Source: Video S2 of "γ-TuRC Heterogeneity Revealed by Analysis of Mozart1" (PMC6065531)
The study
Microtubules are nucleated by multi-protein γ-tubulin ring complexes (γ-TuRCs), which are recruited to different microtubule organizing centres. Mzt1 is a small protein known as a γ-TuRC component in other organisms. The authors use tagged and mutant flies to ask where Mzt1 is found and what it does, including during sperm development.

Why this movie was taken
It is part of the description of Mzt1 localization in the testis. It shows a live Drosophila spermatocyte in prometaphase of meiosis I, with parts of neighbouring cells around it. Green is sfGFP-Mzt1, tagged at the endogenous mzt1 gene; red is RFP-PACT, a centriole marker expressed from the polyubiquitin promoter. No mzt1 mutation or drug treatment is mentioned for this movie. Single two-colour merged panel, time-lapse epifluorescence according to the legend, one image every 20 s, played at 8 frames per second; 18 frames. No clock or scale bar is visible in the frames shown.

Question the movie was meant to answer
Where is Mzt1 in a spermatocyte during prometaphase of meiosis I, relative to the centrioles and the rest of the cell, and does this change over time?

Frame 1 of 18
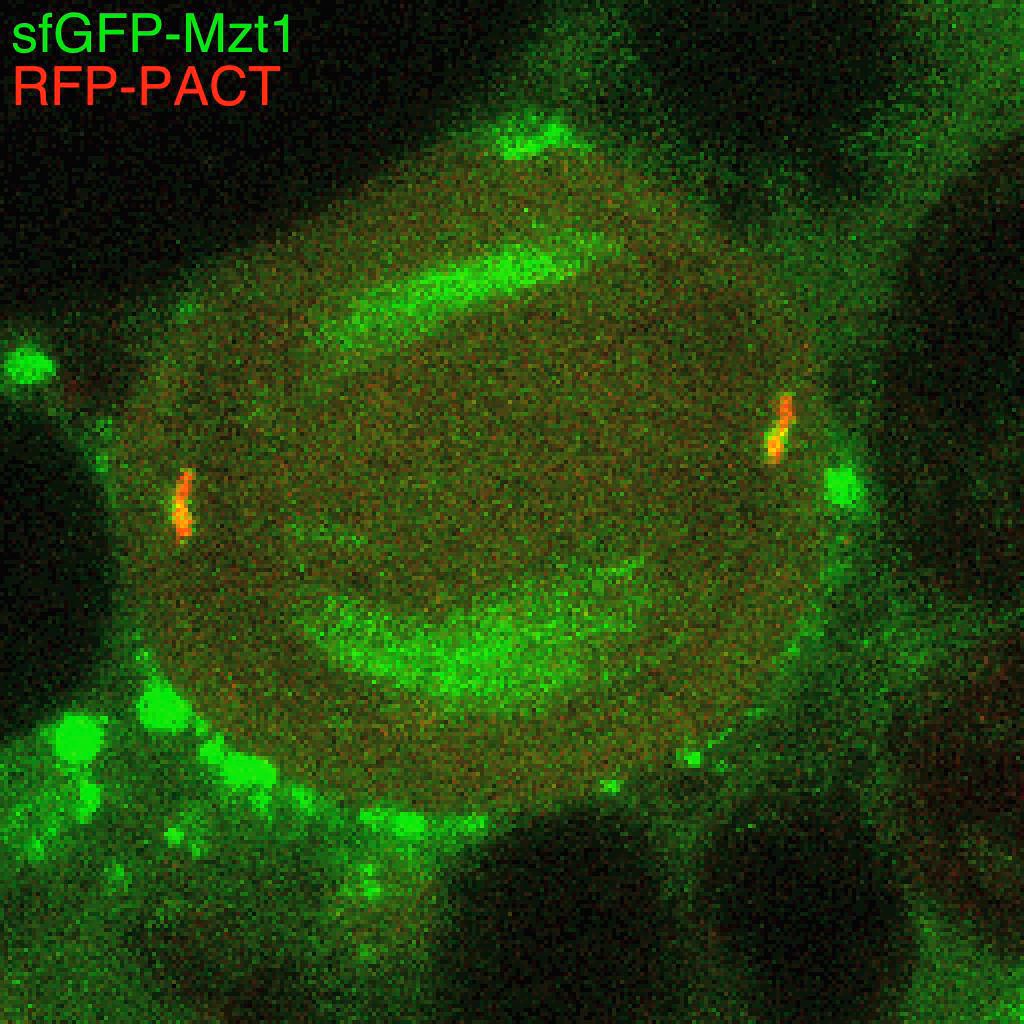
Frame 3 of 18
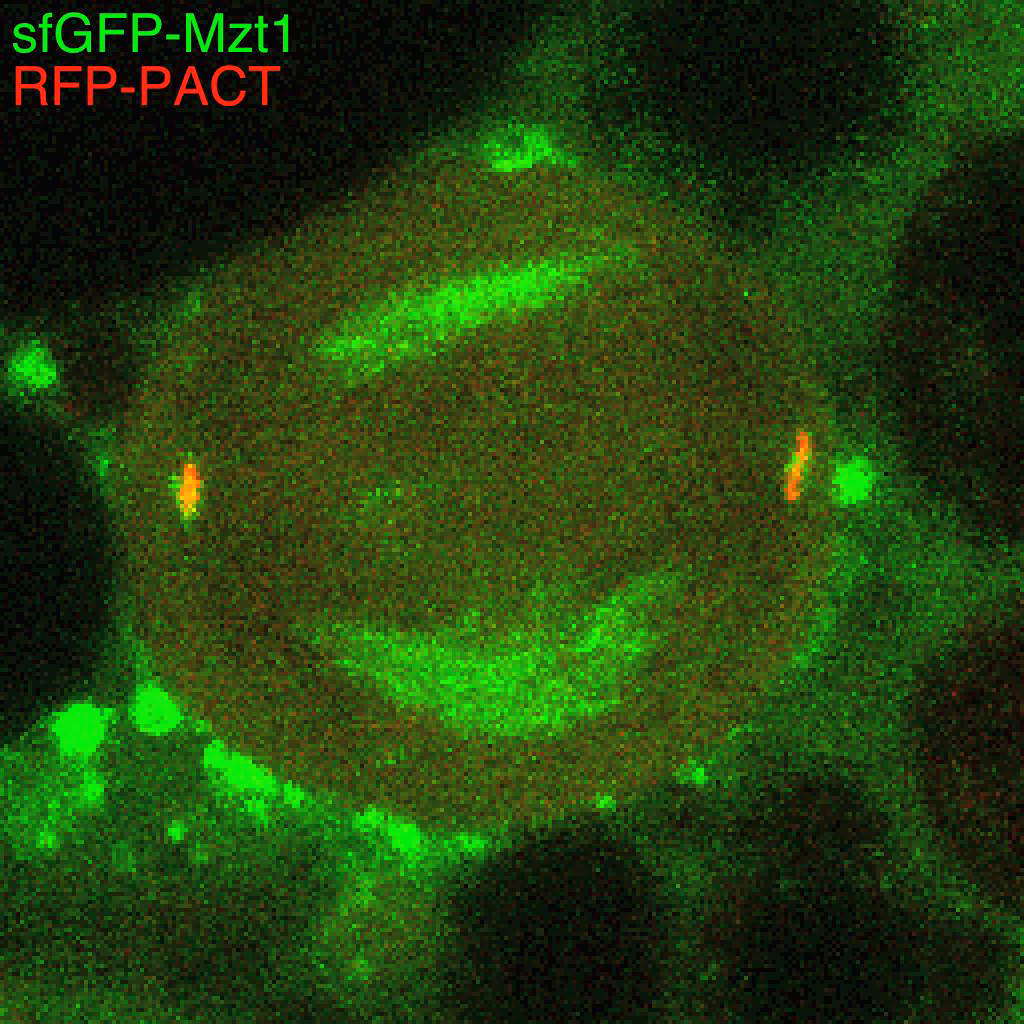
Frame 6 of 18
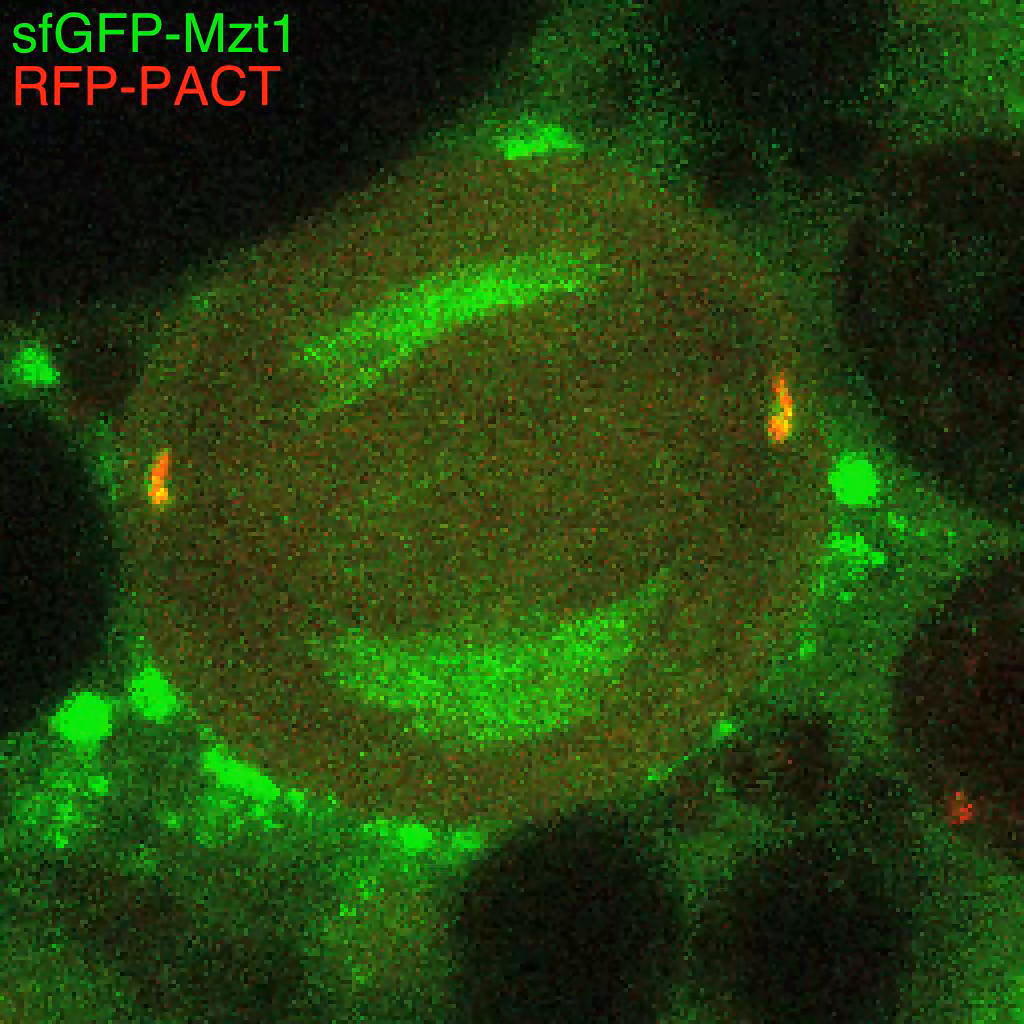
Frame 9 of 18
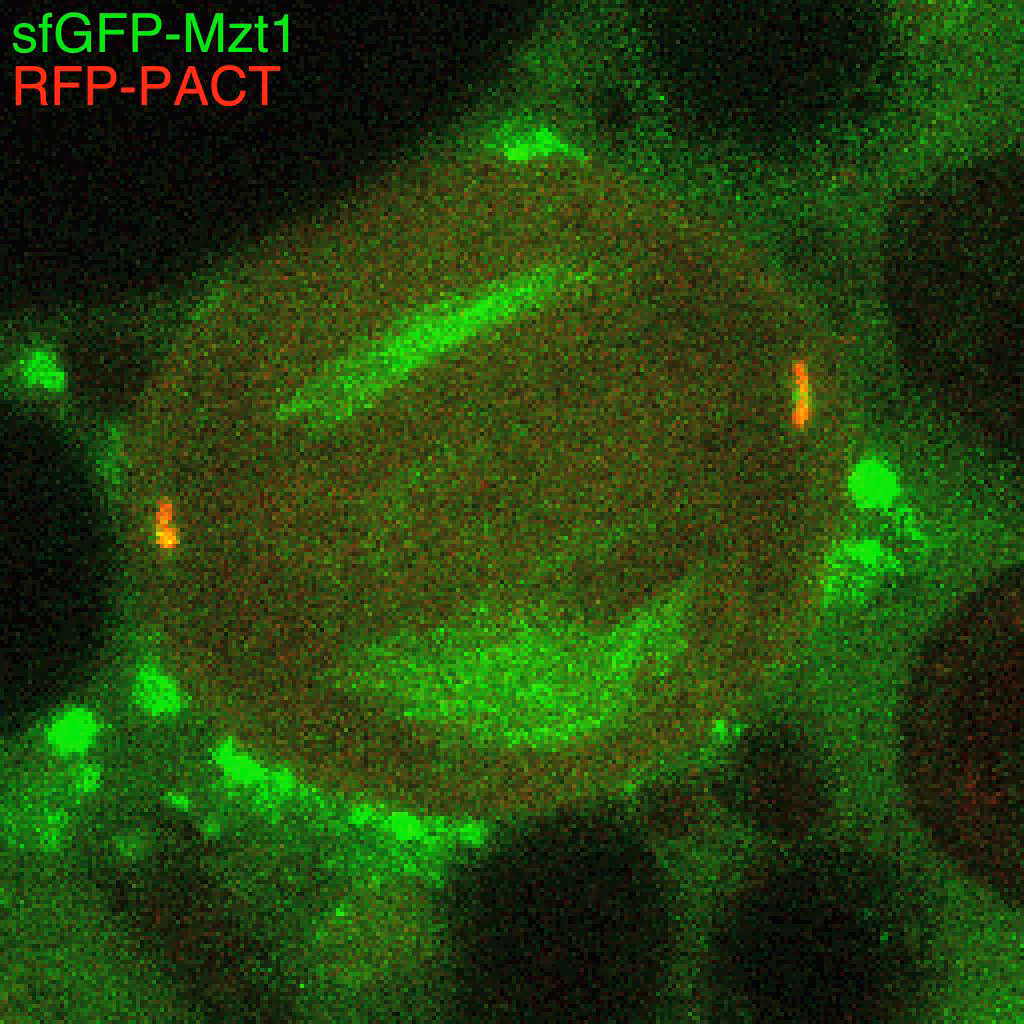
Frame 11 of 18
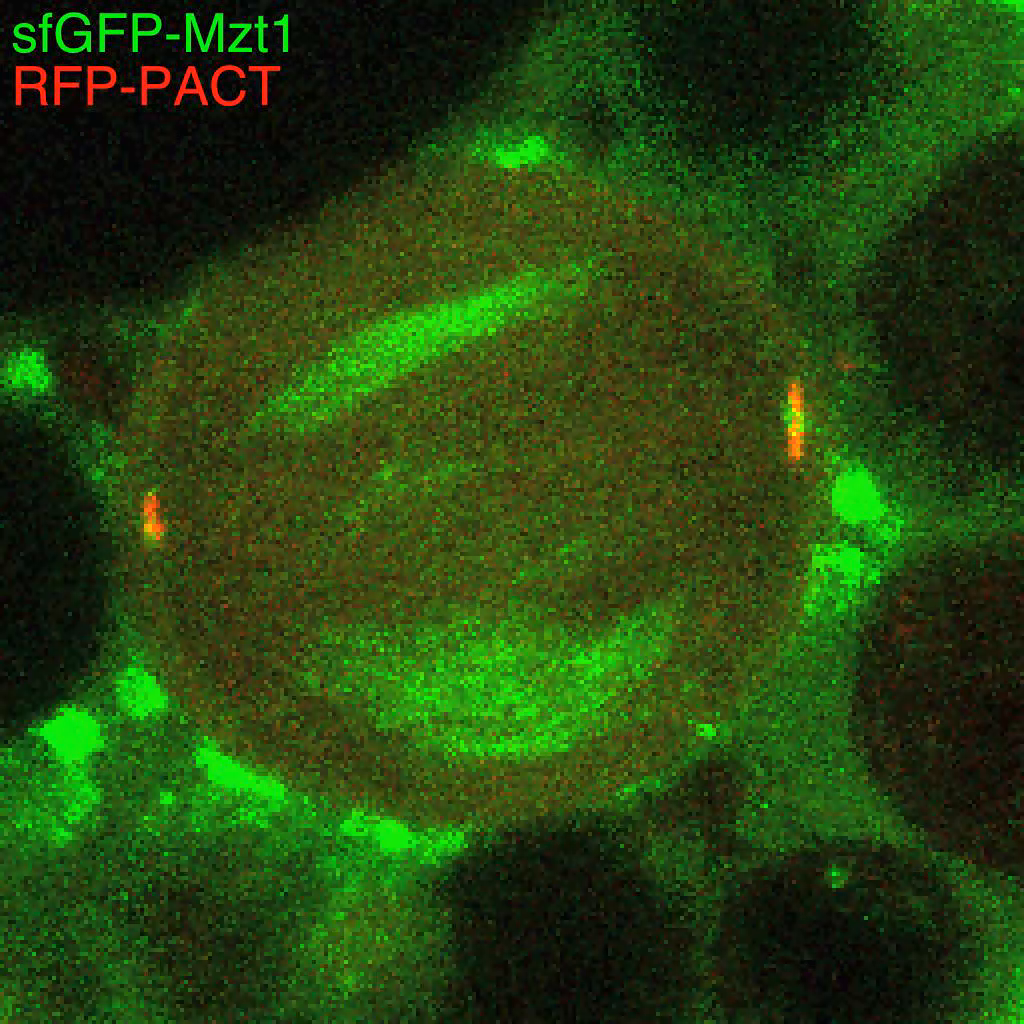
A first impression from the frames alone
Mzt1 stays on the meiotic centrioles and forms no visible pericentriolar cloud. Seen: sfGFP-Mzt1 overlaps the RFP-PACT rods in every image where they are in focus. It never widens into a halo over about 340 s. Known (cited in the notes): γ-tubulin moves from the centrioles into pericentriolar clouds as meiosis begins. Inference: Mzt1 may be missing from, or sparse in, the γ-TuRCs that nucleate the asters, and may mark a separate centriole-bound pool. γ-TuRC composition could then differ between sites in one cell. γ-tubulin is unlabelled, and a weak cloud could be lost in the diffuse cytoplasmic signal.

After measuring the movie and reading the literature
Mzt1 forms a small halo at meiotic centrosomes
In one dividing fly sperm precursor, the protein Mzt1 stays on the centrioles but also spreads slightly beyond them, clearly at one pole and tentatively at the other, so the movie does not show that it is missing from the surrounding cloud; the paper's own pictures already show a faint halo.

When a fly spermatocyte enters meiosis, gamma-tubulin leaves the long centrioles and forms a cloud around them. The first reader saw sfGFP-Mzt1 on the centrioles in Video S2 without a halo and suggested that it may be missing from the complexes that nucleate the asters. The decisive test, gamma-tubulin in the same cell, cannot be run on this movie, and no other movie shows spermatocytes. Everything below comes from one cell with two poles, plus the paper's stills.

Half of the observation stands. Mzt1 overlaps RFP-PACT in all 33 usable pole-frames and does not spread over 340 s. A large, bright cloud is excluded.

'No halo' does not stand at the right pole and is doubtful at the left. Mid-rod, green is wider than red in 17 of 17 frames on the right and 14 of 16 on the left. Just outside the rod, on the side away from the bright surroundings, green exceeds single-frame noise in 14 of 17 frames on the right but only 4 of 16 on the left. Some of the widening may be optical, because green is also a little wider at the rod tips. The excess is nevertheless larger in the middle than at either tip at both poles. When red was blurred to match green at a tip, mid-rod green stayed wider in three of four tests; the exception was one of the two at the left pole. There is no excess beyond 26 pixels, so the halo is small.

The paper agrees. Figure 2D, contrasted for this weak signal, shows a tight V in interphase and a diffuse halo around the pair in meiosis I. Figure 3C shows a gamma-tubulin cloud that is also polarised along the centriole. The Figure S2 legend notes strong gamma-tubulin and relatively weak Mzt1 at meiotic centrioles, and mzt1 mutants build normal asters with normal meiotic gamma-tubulin.

The corrected observation, a small faint halo, is therefore already in the source. That the widened part is the joined proximal ends, and that it is pericentriolar material, are inferences. A lower share of Mzt1 among meiotic gamma-tubulin complexes remains possible but untested, since antibody and GFP brightness cannot be compared. Heterogeneity within one cell is the paper's headline, though for basal bodies and mitochondria in spermatids. A centriole-only Mzt1 pool is not supported.

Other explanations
(1) Mzt1 is sparse relative to gamma-tubulin at meiotic centrosomes. For: Fig. S2C,D and legend, strong gamma-tubulin with weak sfGFP-Mzt1; mzt1 mutants keep normal meiotic gamma-tubulin. Against: antibody and GFP signals are not comparable. Untested in the movie; compatible with the best explanation; 0.35.
(2) Separate centriole-only Mzt1 pool, absent from the cloud. For: strongest green is on the rod; large bright cloud excluded; left pole ambiguous. Against: right-pole halo, Fig. 2D. 0.1.
(3) Channel blur or focus difference makes green look wider. For: green wider at tips too, and one of four blur nulls is not rejected. Against: excess significantly larger mid-rod than at tips at both poles; three of four nulls rejected. 0.15 as the sole cause.
(4) Nearby cytoplasmic or membrane green. For: outward side is bright (left flank 0.41 outward against 0.13 inward), which can inflate left FWHM. Against: the flank measure uses the inward side only. 0.1 as sole cause.

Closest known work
Nearest: PMC6065531 (opened, source), same genotype and stage; Fig. 2D shows the halo, S2 its weakness. Left as new: only a pixel measurement in one cell.
PMC3438536 (opened): gamma-tubulin and Spd-2 almost entirely leave the spermatocyte centriole for a PCM cloud in meiosis; Mzt1 absent from passages read.
PMC8511327 (opened): independent GFP-Mzt1 on the meiotic centrosome; no cloud against centriole distinction in passages read.
PMC10497398 (opened): different gamma-tubulin complexes at one fly mitotic centrosome; Mzt1 not expressed there.
PMC11903878, PMC12789885 (abstracts only): lumenal and pericentriolar pools in human centrosomes.

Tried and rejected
My first use of one left tip as a clean blur control was too strong: its average CI (0.2-4.5) excludes zero, so I replaced it with mid-against-tip differences and blurred-red nulls; one of four nulls failed. FWHM alone is insensitive to broad dim clouds (under 1 px change at amplitude 10), so inward flank excess was used. The dimmest injected clouds (4 to 6 units) are near single-frame noise (4.6-4.9), so they count only in averages. Red saturation noted. Defocused frames dropped. No micrometre scale: no scale bar, x4 enlarged pixels.

